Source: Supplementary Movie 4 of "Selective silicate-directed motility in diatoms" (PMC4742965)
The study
The authors grow the benthic pennate diatom Seminavis robusta, a single-celled alga that glides on surfaces, starve it of silicon, and use counting and cell tracking to test whether dissolved silicic acid (dSi) affects its movement. Small aluminium oxide particles ("beads") loaded with dSi serve as point sources.

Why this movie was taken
It is the one-hour control recording for strain P36 MT+. Silicon-starved cells (for the bead assays, stationary-phase cultures kept 3 days in low-silicon medium) are exposed to a blank bead, prepared with water only and carrying no added dSi. Inverted light microscopy, single panel; no fluorescent marker is mentioned. The label reads "Control bead"; the large irregular bright object near the centre is presumably that bead. Printed clock in min:s, 00:00 to 60:00; playback accelerated 50 times; roughly 10 s per distinct frame (inferred). Scale bar 100 µm.

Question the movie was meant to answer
How do silicon-starved cells move and distribute themselves over one hour in the area around a bead without dSi?

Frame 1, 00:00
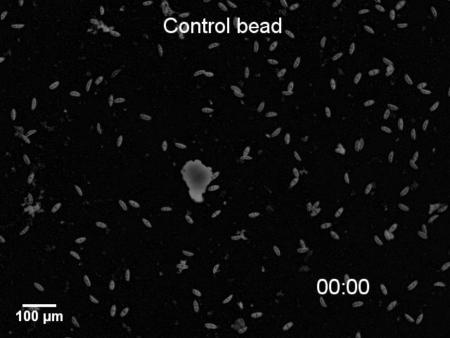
Each spindle-shaped body is one *Seminavis robusta* cell, roughly 35 µm long, enclosed in a silica shell (frustule). Pennate diatoms like this one glide without flagella: in the prevailing model, actin and myosin beneath the raphe, a slit in the shell, pull on secreted adhesive mucilage strands and drive the cell along its long axis, with frequent reversals. Silicon links this movement to growth, because a dividing diatom needs dissolved silicic acid to build new valves, and starvation generally stalls its cell cycle. A starved cell would therefore benefit from finding a silica source.

The blank bead offers no added dSi, so this recording probes baseline gliding, plus any response to the particle itself through touch, adhesion or shading.

At the start, the population is spread over the whole surface, somewhat unevenly, with long axes pointing in all directions, so no shared heading is evident. Most cells are single; some touch in pairs or small clumps, which could be chance contacts, mucilage adhesion or unseparated sisters. Mating is unlikely in a single MT+ strain of a mainly heterothallic species. Only about two cells lie against the bead, with no surrounding halo of cells. One still image cannot show which cells are gliding.

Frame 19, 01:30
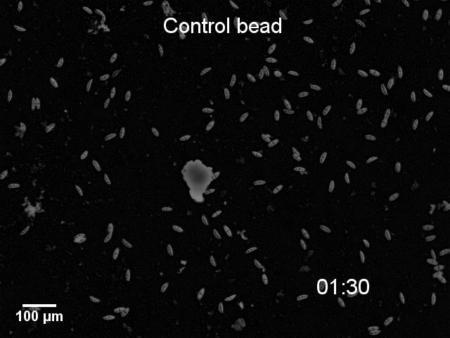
Most of the silicon-starved cells are gliding actively, so three days without silicon has not shut down their motility motor. Over 90 s nearly every cell has changed position and heading, while a minority, including one cell against the bead and several out on the open surface, stay put. These fixed cells and the stationary debris argue against flow or stage drift; the movers are probably propelling themselves by raphe-based traction. The stationary ones may be pausing, stuck or unhealthy.

Contacts are mostly brief. The small cluster to the right of and below the bead breaks up within about 20 s, and new pairs and groups form elsewhere, which favours chance encounters over the lasting adhesion or unseparated sisters considered earlier.

Headings remain mixed and no halo forms. The second cell beside the bead leaves and a cell is there again by 01:30, so contact with this particle does not reliably hold cells. Ninety seconds is too short to exclude a weak bias.

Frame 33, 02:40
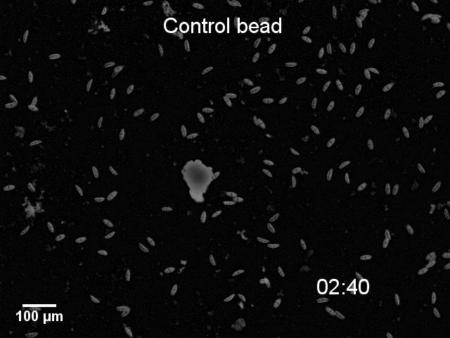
The population keeps gliding without gathering at the blank bead. Most cells have again moved and turned by 02:40, and headings are still mixed, as expected for undirected exploration, though a weak bias cannot be seen by eye.

Gliding looks intermittent: one cell in the crowded area above and right of the bead arrives by 02:20 and holds its position and angle to 02:40, so some stationary cells may simply be pausing. Others, including the one against the bead, have kept their place throughout and are more likely stuck or inactive. A stationary cell to the right of the bead loses its touching partner, again suggesting weak, reversible contact.

The second cell has left the bead's foot. Two or three cells stay close together just beyond it from about 02:00, perhaps slowed by mutual contact or mucilage. Similar groups form and reshuffle far away, so this one is no evidence of attraction to the bead.

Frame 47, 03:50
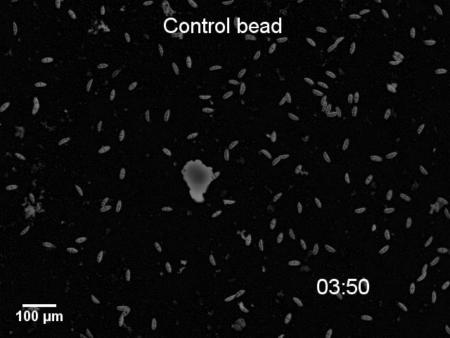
The starved cells keep gliding and reshuffling, but their most conspicuous gathering now lies in the crowded area above and right of the blank bead, roughly 400 µm away. A compact cluster of several cells is present there at 03:00, loosens by 03:20, and a chain of touching cells forms nearby by 03:40 to 03:50. Frequent collisions in a dense patch, perhaps prolonged by mucilage or snagged raphes, could produce this; an unseen local cue cannot be excluded. Beside the chain, two cells stay next to each other from 03:20 to 03:50, swinging nearly parallel and then holding still, so contacts can outlast a single passing encounter.

Near the bead, the close group just beyond its foot has come apart. One of its members, one neighbour and the cell against the bead keep their places while others leave. With no net build-up around it, the bead still shows no visible pull; clustering alone therefore need not signal a silica source.

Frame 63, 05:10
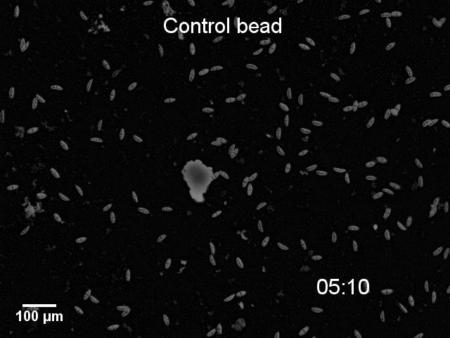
The starved cells are still exploring the surface, and the dense gathering described at 03:50 proves temporary. The chain loosens by 04:20 as members leave and others pass through, and by 05:10 only a short row of touching cells lies in that area. The side-by-side pair next to it lasts until 04:00 but has parted by 04:20. Such turnover fits motile cells colliding and sometimes pausing in a crowded patch better than durable adhesion or a strong local attractant.

The blank bead gets visitors but does not retain them: one cell lies along its upper edge from 04:20 to 04:40 and has gone by 05:00, and by 05:10 another touches the long-stationary cell at its side. Small groups also form nearby, as they do elsewhere.

By 05:10 several cells form a loose file up and to the right of the bead. They could be meeting shared mucilage trails, but chance alignment is equally plausible.

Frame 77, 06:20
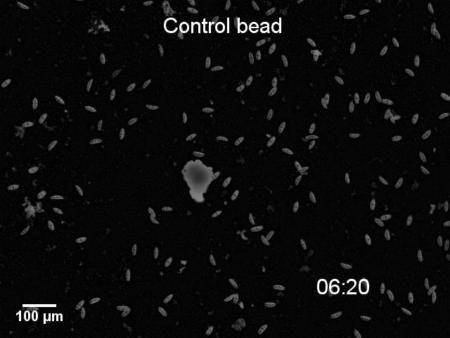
The starved cells keep exploring without settling. The file above and to the right of the bead breaks up almost at once: its members have turned and scattered by 05:20, which favours chance alignment over a lasting shared mucilage track. The short row in the crowded area tightens into a compact clump by 05:20 and has dispersed by 05:40.

Some contact sites outlast these brief meetings. Roughly 300 µm to the right of the bead, visiting cells repeatedly come up against a small fixed object, possibly a fragment or an immobile cell, and several touch there at 06:20. A group near the crowded area also persists throughout while its outline changes, suggesting that members rearrange or are exchanged. Immobile obstacles could snag gliders and seed local clusters, with no silica cue needed.

The blank bead still retains few cells. The partner touching its long-stationary cell has moved away, and another cell lies along its upper edge by 06:20, probably a passing visitor like the earlier one there.

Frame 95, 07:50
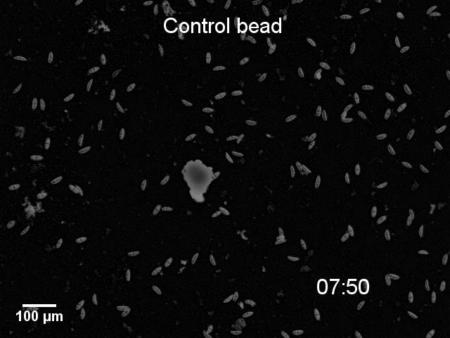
The silicon-starved cells remain split between active gliders and a stationary minority, and that minority is growing: among cells not touching another, those holding place and angle for 90 s rise from about 8% in the first two minutes to about 18% now. Gliders are stopping more often than resters restart, perhaps settling after handling, adhering or pausing.

Stationary cells increasingly look like places where gliders meet. At the contact site to the right of the bead, a nearly fixed core remains while some visitors leave and others pause alongside. Just above it, a cluster thins to a single cell by 07:20, then gains contacts again by 07:40. A resting cell beyond the bead's foot also has a new partner by 07:50. Snagging or local mucilage could briefly slow gliders, though chance collisions would look similar.

The persistent group in the crowded area has dispersed. A new one forms by 07:40 and opens into a curved chain by 07:50. The blank bead retains no one new: its upper-edge visitor leaves, and a cell close to its left side at 07:40 is gone by 07:50.

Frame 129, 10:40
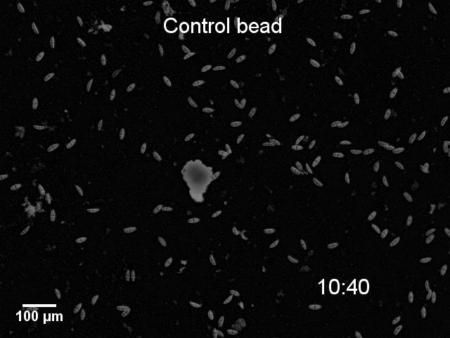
Gliding becomes less widespread by ten minutes: between a fifth and a quarter of uncrowded cells now hold place and angle for 90 s, nearly three times the starting share, while the others keep moving. With no silicon source added, this settling cannot be a response to dSi from the bead; adhesion, spontaneous pausing or recovery from handling are possible.

The longest-lasting gatherings remain away from the bead. The contact site to its right keeps its fixed core while membership changes: about three cells meet there at 08:20 and five or so at 10:40. Cells also repeatedly visit the debris clump on the bead's far left, where several sit close by 09:20. These sites fit gliders being snagged or slowed by obstacles and mucilage, although an unseen local cue is possible.

Elsewhere, clusters turn over quickly. The curved chain has opened by 08:20, and the gathering below and to the right of the bead has dispersed by 08:40. From 09:20 a loose band of cells lies right of the contact site, but its members rearrange, so it may be only chance crossings or weak guidance by trails.

The bead's long-stationary cell stays put, the partner of the resting cell beyond its foot has left, and still no halo forms.

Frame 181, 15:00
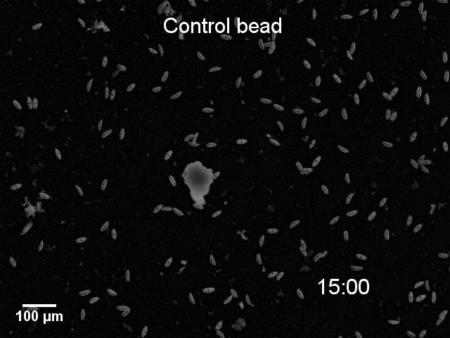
The starved cells keep reshuffling, and stationary cells are again where many brief contacts form. One resting cell below and to the right of the contact site shows this best: it is alone at 12:00, in a compact group of about four at 13:40, and alone again in the same place by 14:20. Such turnover favours collision and temporary snagging over durable adhesion. The contact site keeps its core with about three cells, and a spot farther right is visited repeatedly, holding about four at 15:00. The loose band is gone by 12:00, so its alignment did not last, and fewer cells sit by the far-left debris.

The blank bead draws successive visitors to its upper and left edges. By 15:00 one cell lies close to its left side and a small group sits just above it, while a third cell extends the resting pair near its foot. This is slightly busier than at 10:40, but similar clusters occur elsewhere, so chance passage or obstruction is enough to explain it.

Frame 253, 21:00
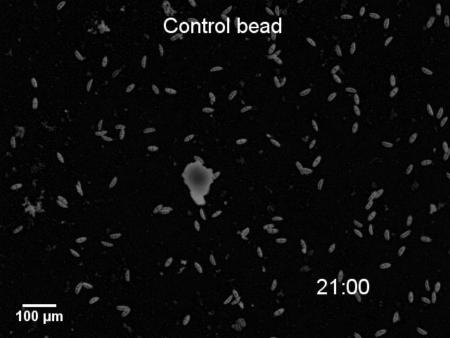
The starved cells glide and collide much as before at 21 minutes, and some resting cells show clearly that stopping need not recruit others for long. One cell well below and to the right of the contact site holds its place throughout; it has a close partner at 16:00, 17:00 and 19:00, but stands apart at 18:00 and 20:00. Another stationary cell nearby has a short chain of cells above it by 21:00. The contact site keeps the same three-cell arrangement, gaining neighbours at 19:00 that have left by 20:00, so its core cells are probably stuck or inactive.

The spot farther right behaves differently: its group shrinks to a pair by 18:00, and that pair has parted by 21:00, consistent with pausing cells resuming motion without a permanent anchor.

Near the blank bead, the group above thins to one cell and the left-side visitor leaves, while one cell touches the upper edge and two lie below the foot by 21:00. This turnover without a halo weakens any reading of 15:00 as early accumulation.

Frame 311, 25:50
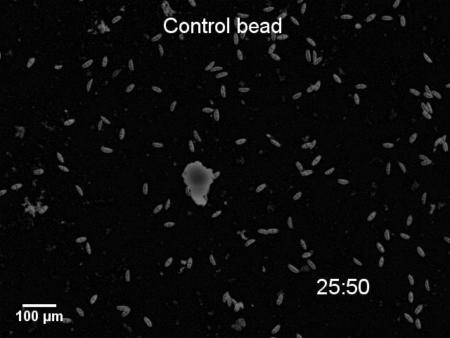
The starved cells keep gliding past one another, and this interval shows both sides of contact with a resting cell. In the crowded area above and to the right of the bead, one cell holds its position and angle throughout; the file of cells around it at 21:00 has left by 21:50, and later neighbours come and go. Farther right, another cell that has not moved since 21:00 has one close neighbour at 25:00 and sits in a clump of about five by 25:50. A stationary cell can thus hold a changing set of visitors, probably through collision and brief snagging, perhaps helped by mucilage, although chance crowding would look alike. The contact site gains neighbours at 22:40, then returns to about three cells, with its touching pair slightly opened, so its core is not rigidly fixed.

At the blank bead, the two cells below the foot and the upper-edge visitor leave, while two others lie just above it by 25:50. Visitors are replaced without building up, consistent with undirected exploration.

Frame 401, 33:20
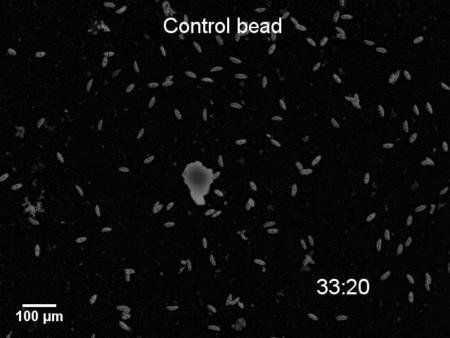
The starved cells still glide past half an hour, while a resting share of about a fifth to a quarter of uncrowded cells persists and keeps losing and regaining partners. To the far right, the clump of about five breaks up by 27:00, leaving its resting cell in place; another cell lies beside it from 30:50 to 33:20. In the crowded area, the cell noted at 25:50 has not moved: three neighbours crowd it at 27:00, it is alone at 30:50 and 32:00, and a small clump covers it at 33:20. A second resting cell just beside it does the opposite, paired at 30:50 and 32:00 and alone at 33:20. Such exchange again fits collision and short pauses, perhaps lengthened by mucilage.

The contact site loses a visitor after 27:00 and keeps its three-cell core, while the spot just above empties of cells by 33:20. A loose gathering of about ten, below and to the right, is conspicuous at 28:20 but scattered by 29:40.

The blank bead sees similar turnover: cells come and go along its upper, left and right edges, and at 33:20 two lie close to its right side while the resting cell near its foot has a partner. These few contacts form no lasting halo.

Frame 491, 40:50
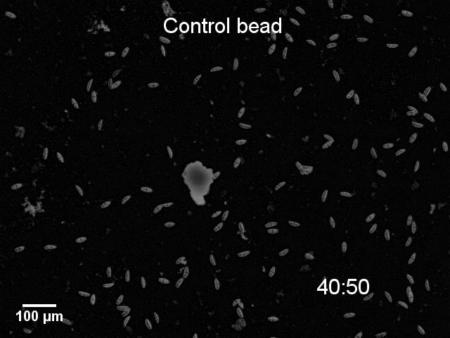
The starved cells still glide at almost 41 minutes, and their local density shifts without building up at the blank bead. The surface above the bead holds less than half as many cells at 40:50 as at 33:20, while a loose gathering has formed roughly 350 µm below and to the left, evident from 39:40. Mixed headings and earlier turnover suggest random traffic, though a weak local cue could look similar. The population in view has also thinned, from about 135 cells in the opening minutes to about 110; outward dispersal is likely, though detachment is possible.

The contact site loses its third cell, in place since about 09:20, after 35:40. Two touching cells remain: one lies still, while the other, lying on the small fixed fragment, changes angle as visitors press against it, so it is probably snagged rather than inert. The pair closes up by 40:50. Above it, a cell to the right of the bead stays fixed while neighbours touch or approach it at 34:40 and 35:50, then leave.

Both right-side bead visitors depart; one cell meets the upper-left edge at 39:40 and has left by 40:50. The resting cell near the foot has two neighbours, but still no halo forms.

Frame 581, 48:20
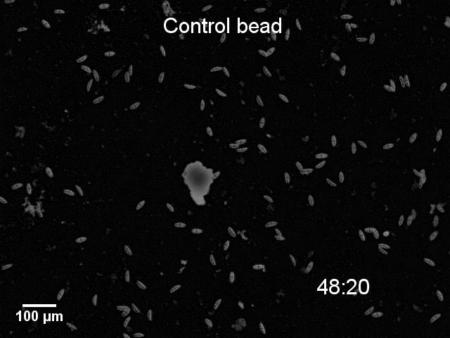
The starved cells become more mobile by 48 minutes: the share of uncrowded cells holding place and angle for 90 s, about a fifth until 41:00, has halved to roughly 10%. Much of the earlier resting was therefore reversible, whether cells restarted their motors or were knocked loose. Remaining resters still collect temporary partners. The contact site's touching pair gains about three companions by 42:00, is alone at 43:20, sits in a larger cluster at 45:50, then loses most of it. The gathering below and to the left of the bead has thinned by 43:20, while cells reoccupy the surface above the bead, supporting shifting random traffic.

Far right and below the contact site, visitors press against a cell that had rested there almost since the start. Between 44:20 and 44:50 its outline shrinks to a bright, round spot, which stays through 48:20; the cell has probably been tipped on end and is seen pole-on. Several cells lie close by at 48:20, but that need not mean attraction.

The three cells beyond the bead's foot have left by 44:40, including the resting one, which had held its place for over 43 minutes. Despite brief visitors, only the long-stationary cell touches the blank bead at 48:20.

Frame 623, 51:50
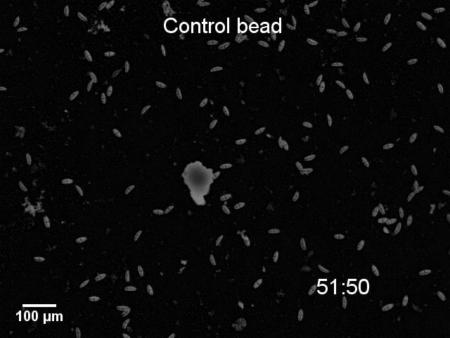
The starved cells keep gliding past 51 minutes, with fewer than one in ten uncrowded cells now resting, and a local pile-up tests the bright, round body described at 48:20. The body holds its place through 50:40 while neighbours change, then is caught in a compact clump by 51:20. As the clump loosens from 51:40 into about eight cells, the body reappears in the same place as a short, bright, slightly elongated outline, still shorter than an ordinary cell seen flat. Collisions probably tilted a cell standing on end partway down, which argues against a settled particle.

At the contact site, one cell stays fixed while its partner swings into a tighter V by 49:00 and opens again by 51:20. The partner therefore seems loosely tethered or snagged, pivoting through its own traction or by being pushed.

Visitors meet the blank bead's upper edge at 50:00 and 50:40 and are gone by 51:20. Three cells lie close to its foot at 51:50, too few and too recent to count as accumulation.

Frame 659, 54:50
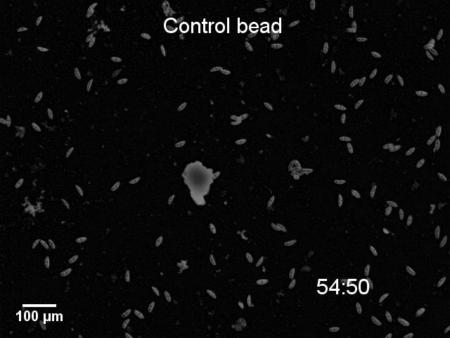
The starved cells still glide actively near 55 minutes, and the loose group of about eight to the far right and below the contact site shows how a few fixed cells can outlast a crowd. The group shifts and scatters by 52:50, new arrivals pack in at 53:50, and most have gone by 54:50. Two nearly parallel cells and the short, bright body hold their places throughout, probably snagged or inactive. The body keeps its shortened outline and angle, as a cell still partly tipped on end would.

The contact site packs into a clump at 52:50, returns to its open V with loose neighbours by 53:20, and is compact again at 54:50, consistent with repeated collision and brief snagging.

The cells near the blank bead's foot disperse, and by 54:50 only the long-stationary cell touches it, again arguing against accumulation.

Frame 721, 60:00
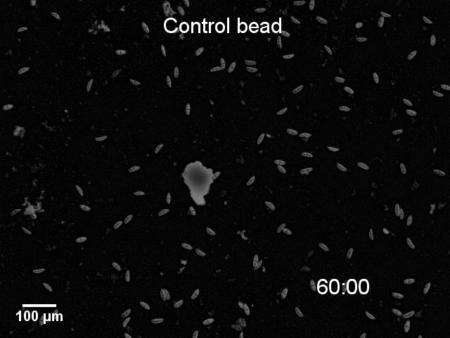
The starved cells are still gliding, turning and colliding at one hour, so silicon shortage has not halted their motor, and they end dispersed with mixed headings. Only about 5% of uncrowded cells now hold place and angle for 90 s, and about 105 cells remain in view, against about 135 at the start.

The contact site's clump breaks up by 55:40, and the cell that had lain still in the V since about 06:00 is gone. Its partner, lying on the small fixed fragment, stays to 60:00 but swings through tens of degrees and back as neighbours touch and leave, as a cell snagged at one end would. The stiller of the two was thus not permanently stuck; it restarted or was pushed free. A compact group farther below and to the right of the bead is present at 57:20 and gone by 58:20. The short, bright body gains touching visitors at 57:20 and loses them, again fitting collision and brief pausing.

At the blank bead, one cell lies just below the foot and a couple sit nearby, while the long-stationary cell remains attached. Across the hour, visitors came and went without forming a halo, as expected for undirected exploration without added dSi. A weak bias would need tracks to exclude.

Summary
Silicon-starved *Seminavis robusta* cells glide for the whole hour. In the prevailing model, actin and myosin along the raphe pull on secreted mucilage strands (PMC11420354). The motor itself is not visible here, but mixed headings and fixed neighbours argue against drift.

At 00:00 cells cover the surface unevenly, and by 01:30 most have moved and turned. The resting share then rises and falls: of cells not touching another, about 8% hold place and angle for 90 s at the start, about a quarter between 10:00 and 20:00, a fifth at 40:00 and about 5% after 50:00. Gliders collide, pause and form small groups that usually dissolve within seconds to minutes, such as the chain at 03:40–03:50. Some groups recur around fixed cells or debris. The contact site right of the bead gains and loses visitors from 06:20; at 60:00 it keeps one cell, which pivots on a fixed fragment.

The blank bead receives brief visitors, slightly more at 15:00, but only one cell remains attached throughout. Local density shifts (sparse above the bead and denser to its lower left at 40:50), and cells end dispersed. Collision and snagging, perhaps helped by mucilage, probably explain the clustering.

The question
Starved cells move actively, apparently without a shared direction, and remain dispersed around a bead without dSi. No halo forms: 100–250 µm from the bead centre, density stays near 70–100 cells per mm². In the companion one-hour recording with a dSi-loaded bead, the same measure climbs from about 200 to about 700 per mm² by 10 min, so an accumulation of that kind would have been seen here. Published work likewise reports that starved *S. robusta* locates silicate by combined chemokinesis and chemotaxis (PMC6331598).

The movie answers the question partly: clearly for the absence of strong, lasting accumulation, but not for speed, turning rate or weak bias, which need tracks. It is one bead and one strain, without replete cells, so by itself it cannot show what starvation changes.

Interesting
1. Resting is mostly reversible and changes with time. Cells settle during the first ten minutes and many are moving again after about 42:00; one near the bead's foot rests until 43:40 and is gone by 44:40, while the bead-attached cell and a few others never move. The rise and fall is fairly certain; the cause is not (handling, adhesion, light or energy state, dislodging). The dSi-bead recording shows no comparable swing (9–16%), though crowding limits that count. Test: viability dye, replicate controls and tracking under constant light.

2. Fixed cells and debris repeatedly gather visitors (06:20–54:50). One long rester is apparently tipped on end as visitors press against it (44:20–44:50), so collisions can move cells. Snagging or mucilage could lengthen contacts; chance is possible. Confidence is moderate. Test: stain mucilage, and compare contact durations at cells, inert obstacles and simulated random positions.

3. Cell number in view falls by nearly a quarter, from about 135 to 105 cell equivalents by covered area, mostly between 18:00 and 45:00, with stable image brightness. This could reflect net emigration from a dense patch, or detachment. The fall is fairly certain; its cause is not. Test: tracked edge crossings and wider fields.

